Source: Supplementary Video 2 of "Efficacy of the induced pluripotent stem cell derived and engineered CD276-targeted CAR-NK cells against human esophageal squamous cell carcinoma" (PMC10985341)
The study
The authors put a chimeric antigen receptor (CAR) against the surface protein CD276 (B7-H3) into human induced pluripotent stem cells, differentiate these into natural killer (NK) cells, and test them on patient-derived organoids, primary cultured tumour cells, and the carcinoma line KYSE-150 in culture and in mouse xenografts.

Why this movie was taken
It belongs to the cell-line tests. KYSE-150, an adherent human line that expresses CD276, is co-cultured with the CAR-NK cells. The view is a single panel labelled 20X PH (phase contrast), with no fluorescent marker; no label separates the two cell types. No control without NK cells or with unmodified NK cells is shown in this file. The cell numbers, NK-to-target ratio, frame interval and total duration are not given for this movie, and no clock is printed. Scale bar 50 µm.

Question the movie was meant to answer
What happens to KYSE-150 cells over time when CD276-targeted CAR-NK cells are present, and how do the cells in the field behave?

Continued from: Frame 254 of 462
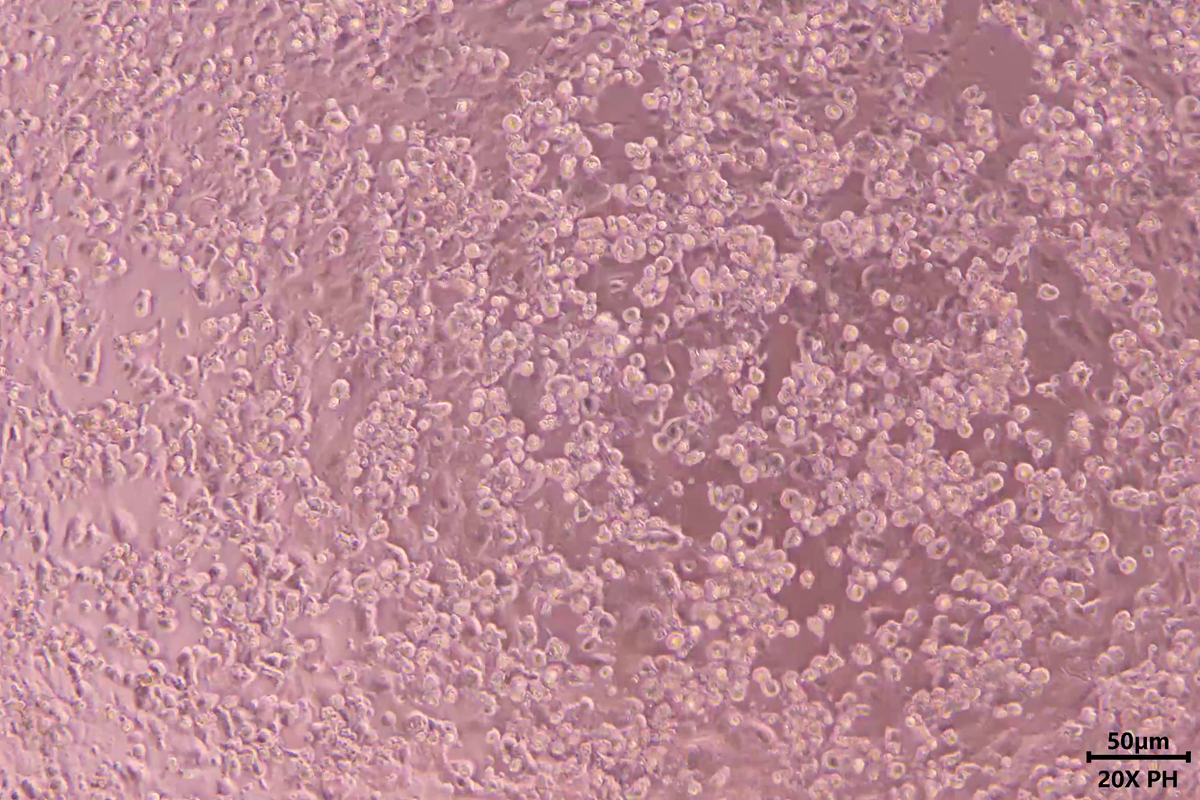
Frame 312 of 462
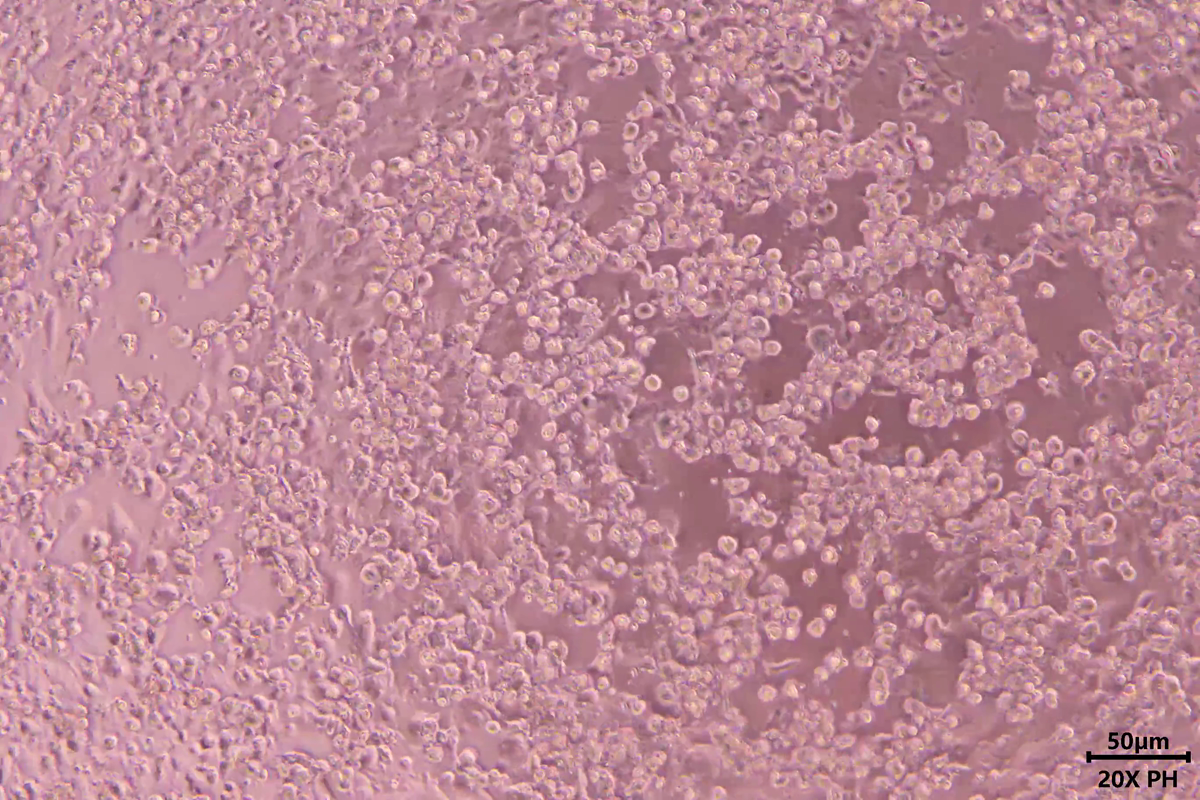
The co-culture is breaking up into a network of dense cell masses around clean-edged gaps, and now the exposed ground really is losing its spread KYSE-150 cells. Strictly smooth ground roughly doubles to about 2% of the field, and triples toward the left. In the clearing toward the right edge, faint flattened outlines disappear early in the interval, leaving smooth ground and one round cell that changes shape but hardly moves. A gap below the central mass opens at about the same time and then persists, while the left-edge clearing widens and loses several slender cells. Tumour-cell retraction and detachment explain this better than NK crawling alone, although the central clearing described earlier partly refills.

One loss can be followed beside the central mass. A dark, spread cell draws up early into a ball about 12 µm wide, still tethered by a thin fibre, as a retracting adherent cell would be. Small compact cells, probably NK cells, touch its lower side throughout. It then loses its bright rim and turns pale grey, which fits membrane leakage in a dying target. A stretched, angular cell, probably KYSE-150, spans two clusters at a gap edge, as if still anchored while its surroundings retract.

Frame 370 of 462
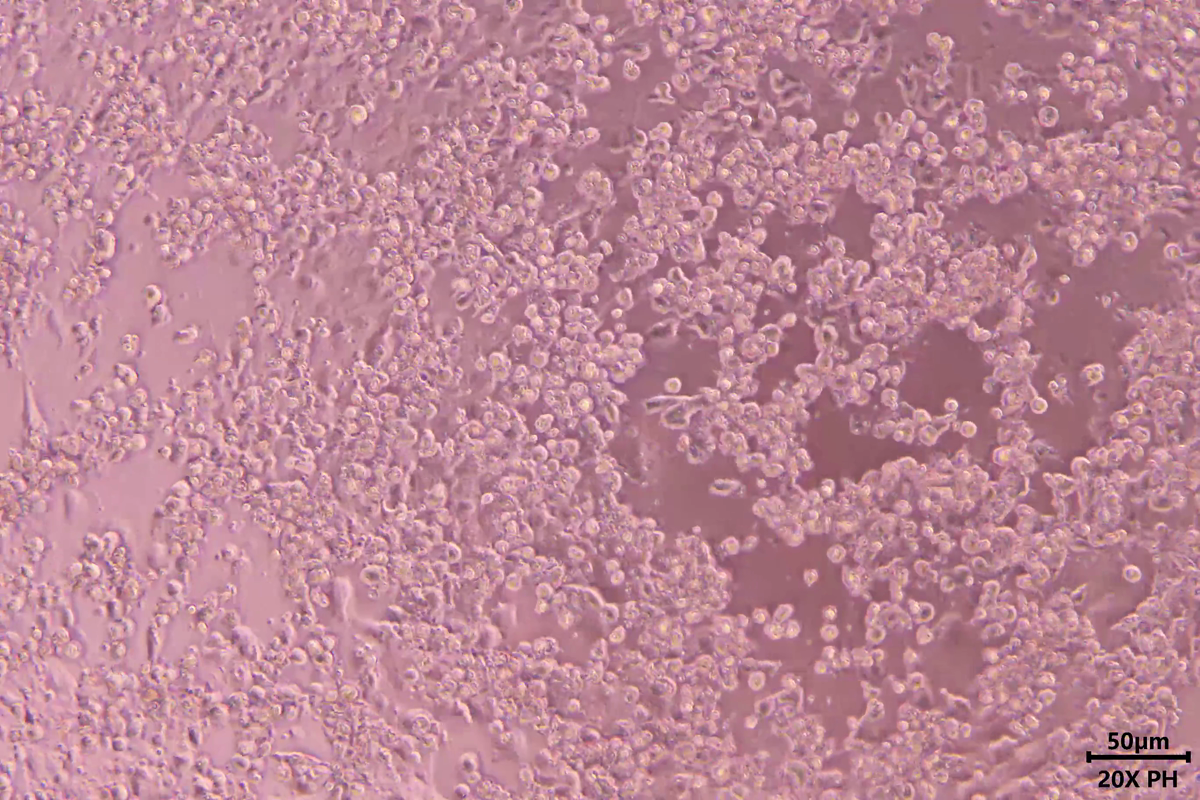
The co-culture keeps opening into clean-edged gaps. Right of centre, the cells separating neighbouring clearings draw into the surrounding masses, mostly in the first two-thirds of the interval, leaving a rounded gap crossed below by a thinning chain of cells. Clearings left of the central mass and toward the left edge also enlarge, and smooth ground doubles again. Aggregating cells, probably mainly NK cells, can pull such gaps open, but few spread KYSE-150 cells remain on this ground, so loss of adherent targets probably contributes.

Within a gap, a cell can be seen to lyse after contact. A compact bright cell touches another at about frame 321; the two form a doublet for two or three frames, and in one further step a single swollen, pale, granular body stands in their place. Such sudden loss of phase brightness is what membrane rupture produces. The body stays put and breaks into small pieces by the end instead of drifting away. Neither partner can be identified: it could be a rounded tumour cell or an NK cell.

The angular, probably KYSE-150, cell that spanned two clusters soon shortens to a compact wedge, as if one attachment had released, and a thin cell beside it pulls in its process and becomes a faint remnant. A slender cell at the left edge still holds on, so some targets apparently survive.

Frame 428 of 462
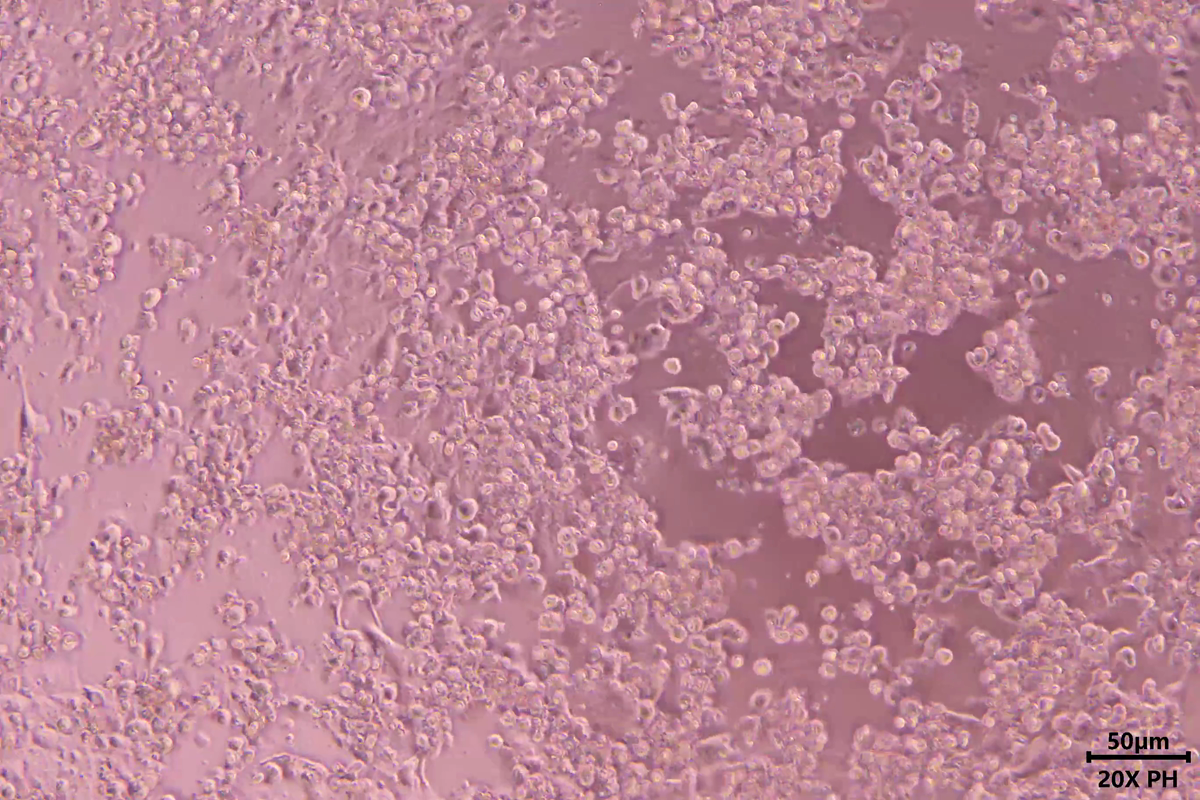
The cell aggregates are contracting and separating into islands, so the gaps are joining up. Right of centre, the column of cells between the rounded gap and the larger clearing breaks away from the mass above about halfway through the interval. It then compacts into an isolated clump of about a dozen or more cells, while the thin chain below is drawn into the lower mass. Cell-to-cell adhesion now seems to exceed hold on the dish, as expected of loosely attached NK cells, perhaps with detached KYSE-150 cells caught among them.

The merged gap shows almost no spread tumour cells, but a few pale, granular bodies stay within it, among them the shrinking remains of the cell that lysed earlier. Their immobility fits dead cells. Toward the left, clearings widen and neighbouring cells gather into granular clumps, yet the slender cell at the left edge persists, and stretched cells with long processes stand out below centre. Above and left of centre, the ground between the round cells keeps a rough, streaky texture, probably a flat tumour layer that is still attached. Loss of KYSE-150 cells is therefore patchy. No new contact-to-lysis sequence is clear here, and the CAR's contribution remains untested.

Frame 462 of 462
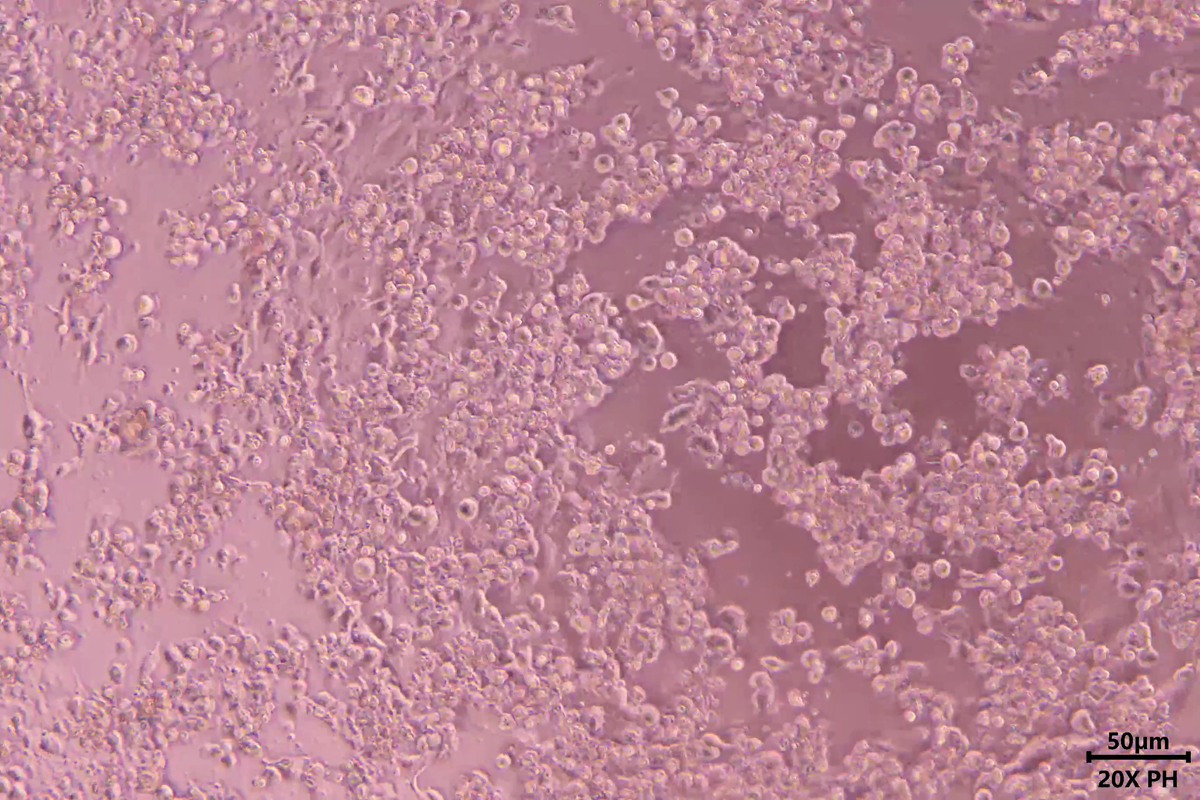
The co-culture ends as adhesive islands over increasingly bare dish. The central mass draws away from the cluster to its right, joining their gaps into one clearing, and left-hand clearings also widen and merge. The process is reversible in places: a column right of centre re-joins its neighbour midway, enclosing a gap, and the isolated clump loosens into a ragged rosette instead of compacting further. That fits living, probably NK, cells shifting adhesions.

Two slender, possibly KYSE-150, cells at the edge of the lower-right mass are lost from view late on; detachment or cover could explain this. The remains of the lysed cell shrink to a small pale body that hardly moves, as a dead cell would, while the slender left-edge cell persists.

Overall, the tumour sheet is lost patchily: strictly smooth ground has grown from under 1% to about 6% of the field, and to about 13% toward the left, whereas a rough, flat layer, probably surviving KYSE-150 cells, remains above and left of centre. With the contact-linked collapses seen earlier, this fits real but incomplete killing. Without controls, CD276 specificity remains untested here.

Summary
Phase-bright round cells, most of them probably CAR-NK cells, gather on an adherent KYSE-150 sheet, cluster, and end as islands between bare clearings, while single tumour cells retract and break up beside them. In other systems, NK cells kill through synapses that deliver perforin and granzymes; here that step is inferred. No clock is given, so times are frame numbers. At frame 1 the tumour sheet is nearly continuous. Round cells settle until about frame 20, while the sheet becomes hard to see mainly because focus moves. From then to 96 they form small groups, and between 70 and 96 a flat tumour cell and a spindle cell collapse with round cells attached; another elongated cell follows at 162–180. From 96 to 254 the groups exchange members, branch and coarsen; a rosette that tightens near 150 loosens soon after. From 254 to 462 clean-edged gaps widen and join, a cell with compact cells attached rounds up and turns pale (262–312), and one of a touching pair lyses near 321–324. By 462 smooth ground is widest at the left and right, but a flat layer remains above and left of centre.

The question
The movie answers partly. KYSE-150 cells in contact with compact, probably NK, cells can be followed as they lose their spread margin and become granular remnants within roughly 10–20 frames, which is good evidence for contact-dependent death of individual cells. The loss of the sheet is patchy: strictly smooth ground grows from under 1% of the field (frames 1–254) to about 6% at 462. Some targets resist for long: an angular cell keeps a round cell on its corner for some 90 frames before it merely rounds up. Effective but incomplete killing is therefore a reasonable reading. However, rounded tumour cells cannot be told from NK cells, synapses and granules are not visible, and aggregation also helps to pull gaps open. The paper's companion movie of patient cells shows a similar loss of spindle cells, but it is also a treated culture. Without controls, neither CD276 dependence nor the CAR's contribution can be judged.

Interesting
First, response time after contact varies: one flat cell tolerates bright cells on it for more than 50 frames and then collapses in about seven, while the angular cell beside it holds out longer. Several hits may have to add up, or only some NK cells may be competent killers. I am confident of the sequences, not of the cause. Label NK cells and add a death dye and a granule marker, to count contacts and granule releases per death.

Second, clusters form, loosen and re-form, and gaps open as neighbouring masses draw back. Adhesion between NK cells, perhaps through LFA-1 and ICAM-1 as in activated T cells [PMC6143661], may gather them away from targets, while killed tumour cells release their anchorage. I am confident of the clustering and moderately sure of the retraction. Block LFA-1, compare NK cells cultured alone, and track labelled KYSE-150 cells with and without caspase or myosin inhibitors.

Third, a slender cell at the left edge and a flat layer above and left of centre persist through 462. They could be resistant or CD276-low tumour cells, or simply poorly contacted ones. I have moderate confidence that they are attached cells, low confidence in the reason. Stain survivors for CD276 and a tumour marker, then re-challenge them with CAR-NK and unmodified NK cells.

